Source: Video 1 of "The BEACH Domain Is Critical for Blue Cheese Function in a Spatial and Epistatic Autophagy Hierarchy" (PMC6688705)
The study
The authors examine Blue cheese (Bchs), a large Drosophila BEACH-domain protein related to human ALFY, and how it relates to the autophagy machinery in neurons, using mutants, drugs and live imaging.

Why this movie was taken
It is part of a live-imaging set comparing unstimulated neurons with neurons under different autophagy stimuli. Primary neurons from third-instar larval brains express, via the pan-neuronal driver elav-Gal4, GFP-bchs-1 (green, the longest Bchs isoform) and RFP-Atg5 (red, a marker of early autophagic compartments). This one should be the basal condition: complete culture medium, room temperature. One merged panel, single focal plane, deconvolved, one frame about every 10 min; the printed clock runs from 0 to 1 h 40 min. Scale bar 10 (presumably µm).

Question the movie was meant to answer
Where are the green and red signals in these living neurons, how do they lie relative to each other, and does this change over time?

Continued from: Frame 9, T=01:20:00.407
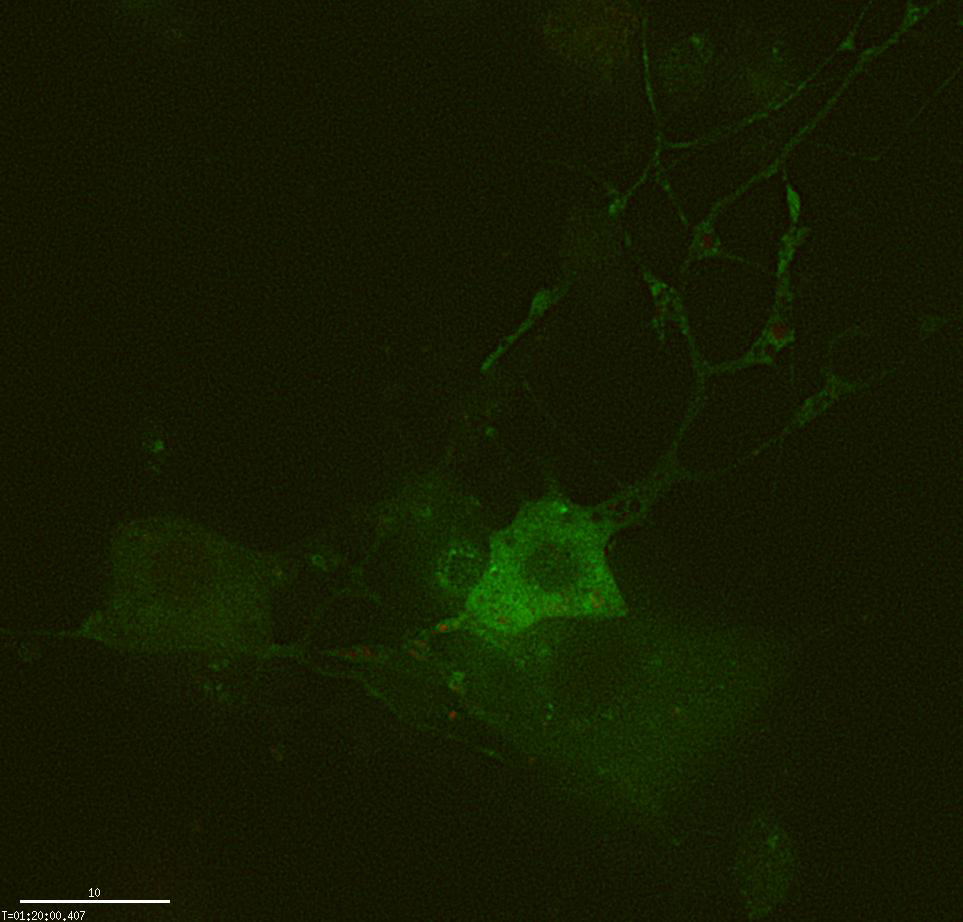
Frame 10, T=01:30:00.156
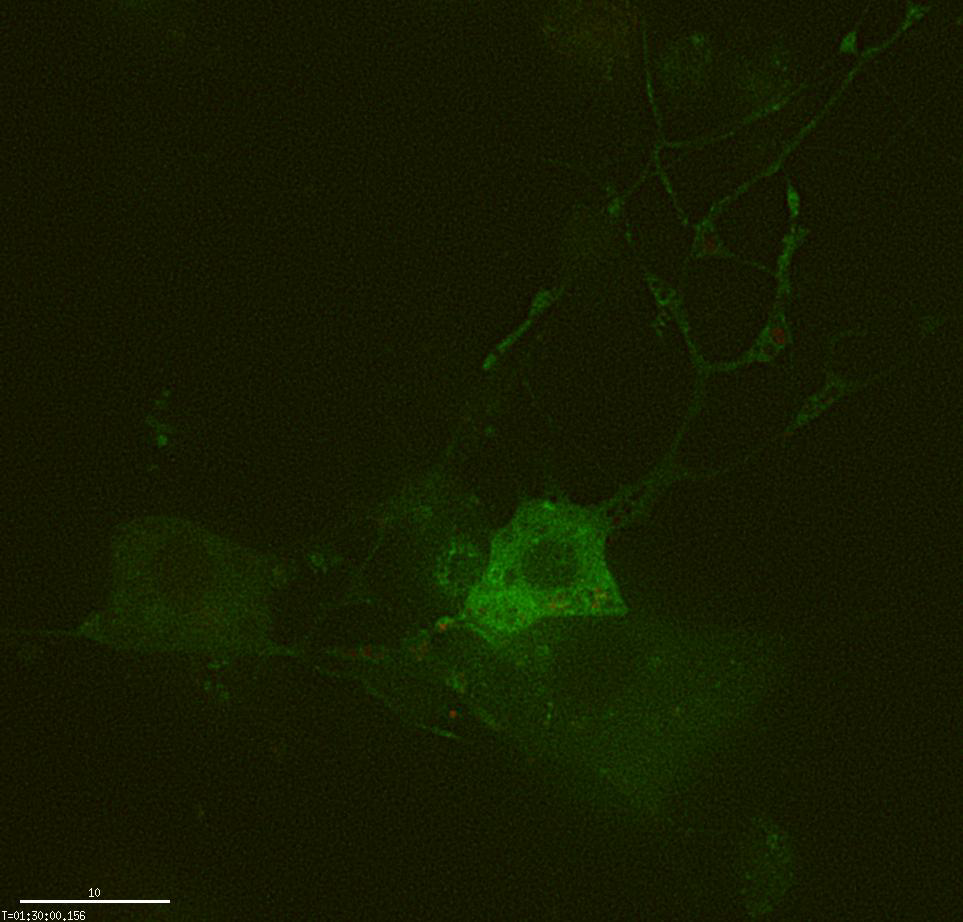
In the bright soma, the Atg5 compartments keep their place along the lower margin but now resolve into more separate spots: a row beneath the nucleus and a tight group at the corner. This could be recruitment of new compartments or one cluster spreading out, though the wider, sharper nucleus suggests that focus contributes. A few spots overlap Bchs, again without a matching Bchs focus.

The Bchs focus at the soma's left edge is replaced by a small ring around a dark centre at nearly the same place. The focus was therefore probably the rim of a vacuole, with Bchs on its membrane or in cytoplasm squeezed against it. The upper-edge focus is dimmer and about 1 µm away, still without Atg5.

In the neurites, both RFP-filled pockets stay anchored, the larger beside small dark vacuoles. The compact Atg5 spot in the thin process also holds position against a Bchs patch, so the two remain adjacent there for another ten minutes rather than clearly merged.

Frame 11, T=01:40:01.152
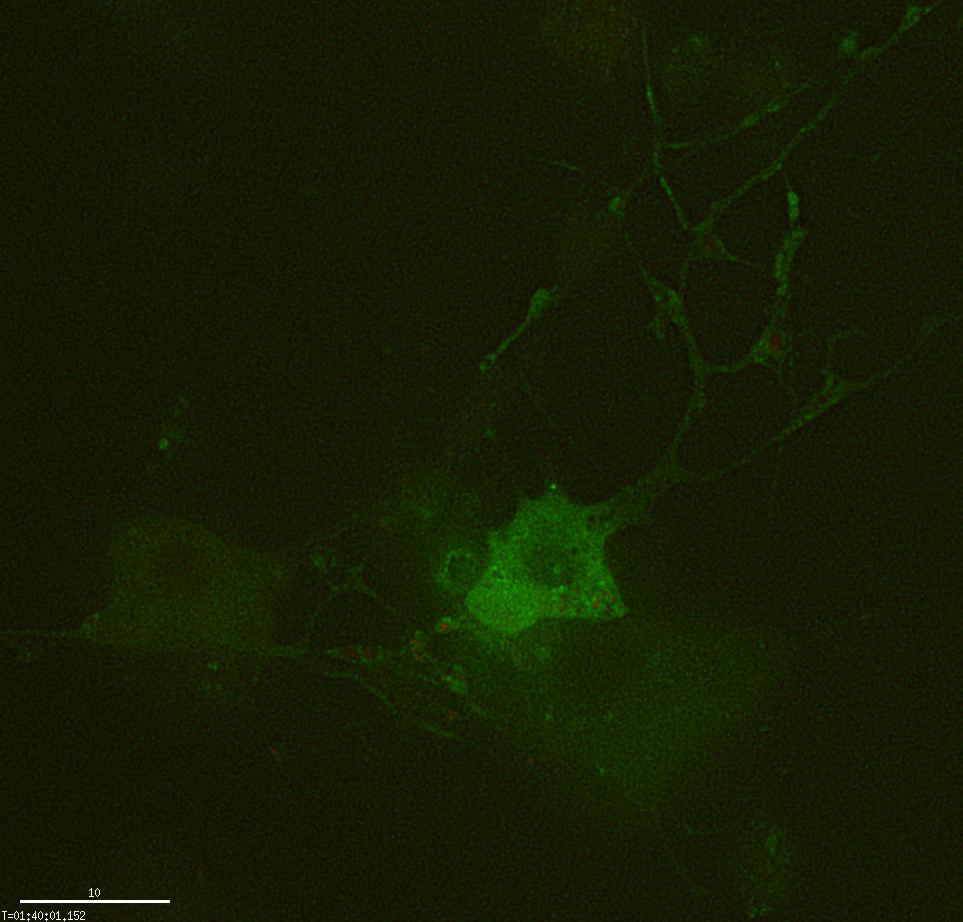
The Atg5 compartments mostly stay in place through this last interval while the soma is cut at a slightly different depth. In the bright soma, the row beneath the nucleus and the corner group persist, several now in small Bchs-poor gaps, which makes their earlier overlap look more like surrounding cytoplasm than shared membrane. The lower-left lobe keeps the rounded outline it has had since 1 h 10 min but loses its mottling and faint Atg5 spots. It looked similarly smooth at 1 h 10 min, when the nucleus was also blurred, so depth is a more likely cause than a new bleb or swelling. A compact Bchs focus now sits at the tip of a small surface point, about 1.4 µm from the earlier upper-edge focus, and carries no Atg5.

The anchored neurite pockets remain but look dimmer. In the thin process, the compact Atg5 spot keeps its Bchs neighbour, and a second mixed cluster is clearer nearby. The isolated Atg5 spot fades but has not moved since the start.

Over 100 minutes, the presumed basal state shows long-lived Atg5 compartments, mostly separate from Bchs foci, with occasional close apposition and no lasting increase in overlap.

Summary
These neurons keep most GFP-Bchs in the cytoplasm, while RFP-Atg5 marks a few discrete compartments. Atg5 normally acts on growing phagophores, which in other cells last minutes. Here most of the Atg5 structures that can be followed last far longer. In neurite swellings, Bchs-poor pockets about 1 µm wide hold RFP-Atg5 from 0 to 1 h 40 min, staying within 1 to 1.5 µm of one place, so some may be later, degradative compartments. A compact spot in the thin process beside the bright soma is parked from 20 min to the end, and an isolated spot outside the bright soma does not move for the whole 100 min. In the neighbouring neuron a compact Atg5 body is sharp from 20 to 60 min, probably after lying out of focus at 0 and 10 min, and moves about 1.4 µm between 30 and 50 min. In the bright soma, spots along the lower margin are sharpest from 30 to 60 min and blurred or weaker afterwards. The focal plane shifts gradually after 10 min, sharpening the nuclei, and returns toward the neurites at about 1 h 10 min. Many apparent gains and losses of spots and vacuoles follow these shifts, so neither new formation nor turnover is established, and autophagic flux cannot be read from these positions.

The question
The movie answers partly. Bchs is diffuse with a few small foci, and Atg5 is in spots and pockets. They are mostly separate: the neurite pockets exclude Bchs (30 and 50 min, 1 h 20, 1 h 40), the neighbour's Atg5 body gathers none (30, 50 min), and the brightest Bchs foci in the soma carry no detectable Atg5 (40, 60 min, 1 h 20). Close contact occurs in the thin process (1 h 20, 1 h 40). The clearest overlap is one focus in a faint cell, weak at first and strong from 20 to 60 min, until the plane moves away; autofluorescence could mimic it. Overlap along the bright soma's margin may be only surrounding cytoplasm. I see no lasting increase in overlap or build-up of Bchs foci. In another movie of the set (condition not known to me) Bchs foci in the cell bodies roughly double within an hour, so such a response would probably be visible. Focus changes, ten-minute sampling, fading signal and one field limit these conclusions, and the basal condition is presumed.

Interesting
Anchored neurite pockets: Atg5-containing, Bchs-poor compartments stay in swellings and branch points throughout. They could be local degradative stations or stalled autophagosomes. I am confident they persist, unsure of their identity. Test with LysoTracker, Atg8 and Lamp1 markers, and electron microscopy of the same cells.

Granular Bchs in dim cells: Bchs looks punctate in the small profile beside the bright soma and in the faint cell, but mostly diffuse in the brightest neuron. Small, round, granular profiles also occur in two other movies of the set. Overexpression may hide a vesicular pool, or these may be different or unhealthy cells. Moderate confidence in the pattern, low in the cause. Test with endogenously tagged Bchs and a viability dye.

Long-lived compact Atg5 bodies: the neighbour's mobile body, the parked spot in the thin process and the immobile isolated spot all outlast a typical phagophore. They may be stalled sites, aggregates of tagged protein or late compartments. Their persistence is fairly certain, their nature is not. Test by photobleaching recovery, with Atg8 and Ref(2)P markers, in z-stacks taken every few seconds.

